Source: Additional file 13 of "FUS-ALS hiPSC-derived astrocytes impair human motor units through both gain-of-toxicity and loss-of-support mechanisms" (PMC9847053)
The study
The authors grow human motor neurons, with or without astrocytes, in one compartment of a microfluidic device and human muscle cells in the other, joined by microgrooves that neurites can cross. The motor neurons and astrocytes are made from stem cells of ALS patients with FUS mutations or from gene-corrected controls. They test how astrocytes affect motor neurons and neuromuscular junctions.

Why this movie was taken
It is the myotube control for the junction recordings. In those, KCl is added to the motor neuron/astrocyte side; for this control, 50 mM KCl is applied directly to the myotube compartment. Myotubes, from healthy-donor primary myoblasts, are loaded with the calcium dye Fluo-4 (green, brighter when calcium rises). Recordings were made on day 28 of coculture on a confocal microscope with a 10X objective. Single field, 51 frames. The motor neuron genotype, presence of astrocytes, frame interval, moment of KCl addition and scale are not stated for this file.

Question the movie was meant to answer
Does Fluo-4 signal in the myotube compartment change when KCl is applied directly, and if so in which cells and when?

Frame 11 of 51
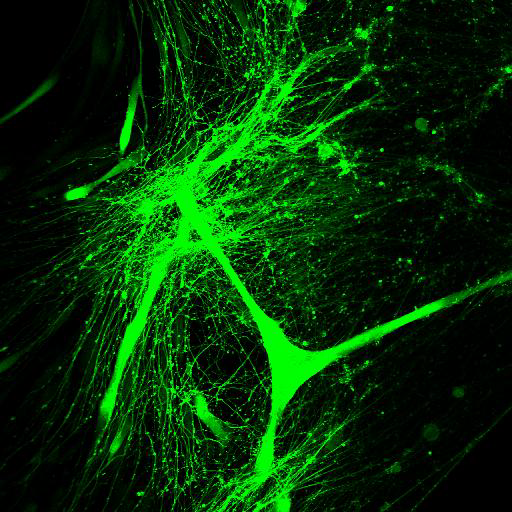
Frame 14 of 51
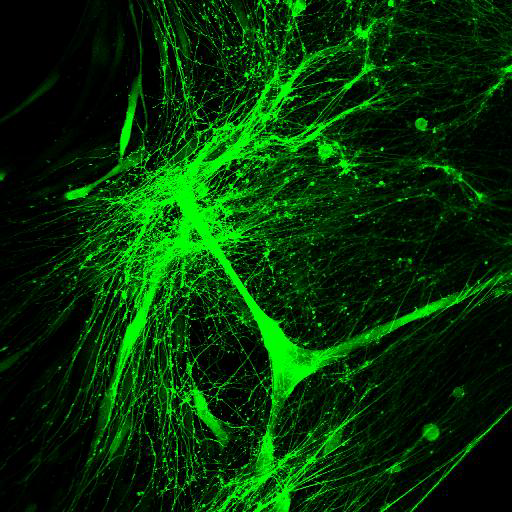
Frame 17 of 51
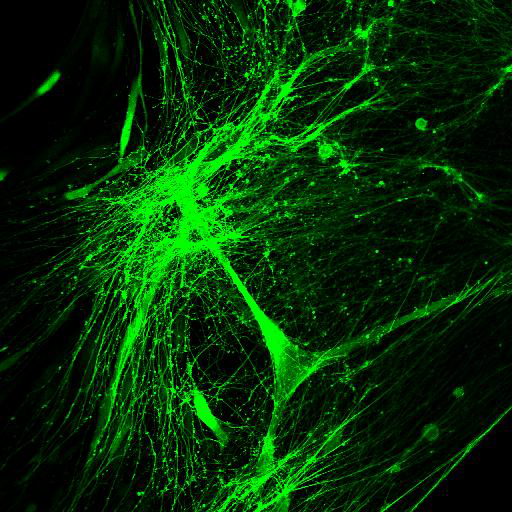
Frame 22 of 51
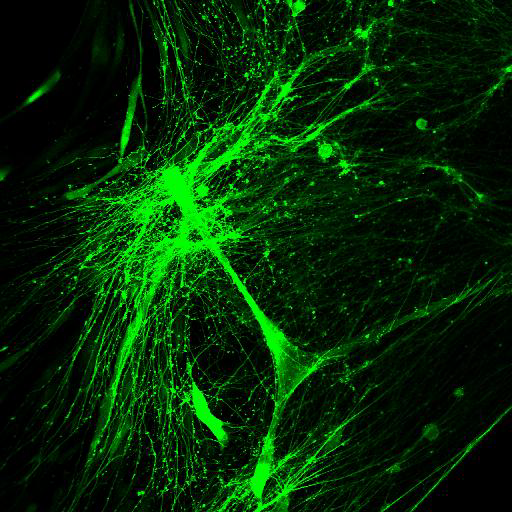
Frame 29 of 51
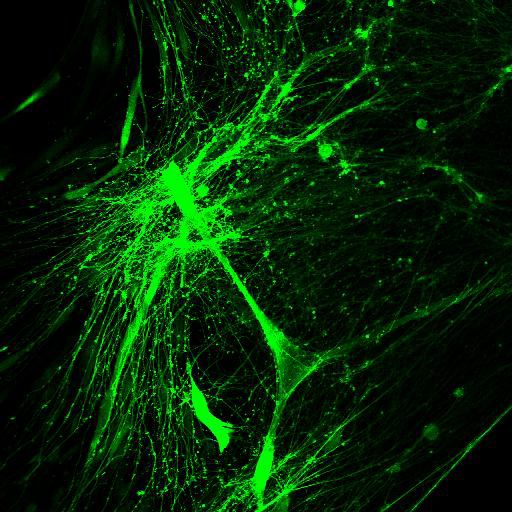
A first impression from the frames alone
Late calcium rises begin preferentially at or near cell ends, after the branched body has started to draw in. Seen: the branched body draws in its free edge from frame 11, and late rises then appear around frames 16-19 in the margin cell's inner end, the hub segment and the outer lower arm, and around frame 23 near the hub end of the tapering myotube. The long arm and branched body only decline. Inference: contraction pulling on anchored ends could stretch or tear membrane there and let calcium in, starting slow inward waves. Contracture strain would then link the first response to the second. Alternatives are thick ends, locally dense stores, separate cells lying over the ends, or local transmitter release. The spindle cell, which brightens over much of its length, fits less well.

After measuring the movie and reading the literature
Potassium triggers delayed, slow calcium waves in myotubes
In one movie, seconds after potassium made cultured human muscle cells light up with calcium, a second rise started at five small sites, three of them near a cell end, and at four of the five it crept slowly along the cell; the cause is untested.

Three things are untested: what causes the late rises, whether they prefer cell ends beyond chance, and whether they recur, because only this movie has direct KCl.

When KCl reaches the muscle side, nearly every cell and neurite in view brightens between frames 10 and 12, then fades. The first reader saw that some places brighten again. That is right. Kymographs of five such sites show a gradual front in four.

The clearest is the myotube at the upper left margin. It has nearly recovered by frame 15; at 16 its inner end rises about sixfold. The bright zone travels down the cell as a band, at about 5 and later 1.5 pixels per frame, dimming behind. The outer lower arm starts at its far end at 18-19 and its front climbs towards the branched body. The hub starts near its upper end at 18-19 and creeps into the long arm, but near-saturation makes this weak. The spindle, which the reader set aside, fills both ways from its middle or upper part from frame 16. The tapering myotube brightens in a short stretch at about 23 and hardly spreads. So three of five start near an end: suggestive, not a demonstrated preference.

The proposed cause, contraction pulling on ends, is not supported, though not excluded. For it: all five rises follow the start of body contraction, the outer arm was tugged 2-3 pixels and the long arm nearly one. Against it: the margin, tapering and spindle sites moved by background or little more before lighting up, and the margin tip retracts only after its wave. Tracking follows mostly neurite texture, so muscle strain could be missed.

In five neuron-side KCl movies, late rises occur in four. None has a slow front starting at an end, but one cell in file 10 fills stepwise over frames 27-35, towards its end. Late rises are therefore not special to direct KCl; the end-started slow front has been seen only here.

The paper uses this recording as a positive control; the text passages read and Fig. 6 show no second phase. Slow calcium signals under high potassium, including slow mitochondrial waves dependent on IP3 and ryanodine receptors, are known in muscle. I read this as a human example of a known kind; the mechanism is inferred. What remains new is small: a band in one cell, starts near an end in three of five, and retraction after the wave in one. Blocking IP3 receptors and, separately, myosin, with unsaturated imaging, would decide.

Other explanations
1. Contraction strain or tearing at anchored ends (first reader), 0.12. For: 5 of 5 late rises follow the start of body contraction; 3 of 5 lie near ends; the outer arm was pulled 2-3 px and the long arm about 0.9 px before the arm and hub rises. Against: margin, taper and spindle sites (3 of 5) moved by background or little more before onset; in the margin cell calcium falls behind the band and the tip retracts only later. Limits: tracking follows mainly neurite puncta, not muscle membrane; isometric tension is not excluded. The right arm has no late rise but moved only about 0.2 px, so it is no test. Decisive test (myosin block) not run. 
2. Separate overlapping cells switching on, 0.1. For: sharp-edged bright segments in hub and arm; no membrane label. Against: edges advance gradually; the first response runs continuously through arm and margin cell. 
3. Local transmitter or receptor-rich sites as trigger, 0.15. For: neurites contact hub, spindle and lower arm; a faint thin process reaches even the margin tip. Against: neurites brighten at 10-12, several frames earlier. 
4. Spontaneous or ongoing myotube activity unrelated to direct KCl, 0.2 as a contributor. For: late rises in 4 of 5 neuron-side movies. Against: none has an end-started slow front; no late-type event in frames 1-9 here, a short baseline. 
5. Staggered KCl arrival, 0.05. Against: all five sites already responded by frames 10-12. 
6. Focus or movement artefact, under 0.03 for the margin and outer arm; the hub's small rises are less secure.

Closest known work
Nearest opened: PMC6026899 (passages). Adult mouse fibres in 65 mM K+ show a slow sustained mitochondrial calcium rise needing RyR1 and IP3R, and mitochondrial waves at 0.25 um/s. Same: K+ depolarisation and slow propagation. Left as new: a cytosolic dye, human primary myotubes, a delayed second phase, starts near an end at 3 of 5 sites. 
PMC2217318 (Araya 2003, NOT opened; title in the a check reference list): depolarisation-evoked, IP3R-mediated slow calcium signal in skeletal muscle cells. Probably closer still; may already show such waves. 
PMC4827232 (abstract opening only): depolarisation, ATP release, slow calcium transients. 
PMC9361872 (passages): delayed regenerative 'calcium bombs' with contracture at mouse endplates, under esterase block and nerve stimulation. 
PMC5593883 (passages): light depolarisation fills a C2C12 myotube in under 25 ms, unlike these fronts. 
PMC4642533 (passages): contraction-linked calcium influx in dystrophin-deficient human myotubes; bears on the strain rival. 
PMC6005141 (passages): IP3R signals in human myotubes; no wave in the passages read.

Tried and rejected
Contraction before end rise: local tracking at 16 windows, after a first version failed on a library argument. Result mixed: outer arm clearly and long arm slightly moved before the nearby rise; 3 of 5 sites did not. Drift, repeated frames and display scaling: rejected. Margin tip threshold is unreliable (jumps to 34 at frame 35), so correlation and images were used. Hub front by fixed threshold failed through saturation; half-rise times used. File 7, frames 43-47: many puncta brighten together, likely a focus change. File 8 has 28 frames, so late events could be missed. Withdrawn from my first version: 'late rises in 3 of 5 other movies' (4 of 5), 'all fill within a frame' (file 10 fills stepwise), and the right arm as evidence against strain.

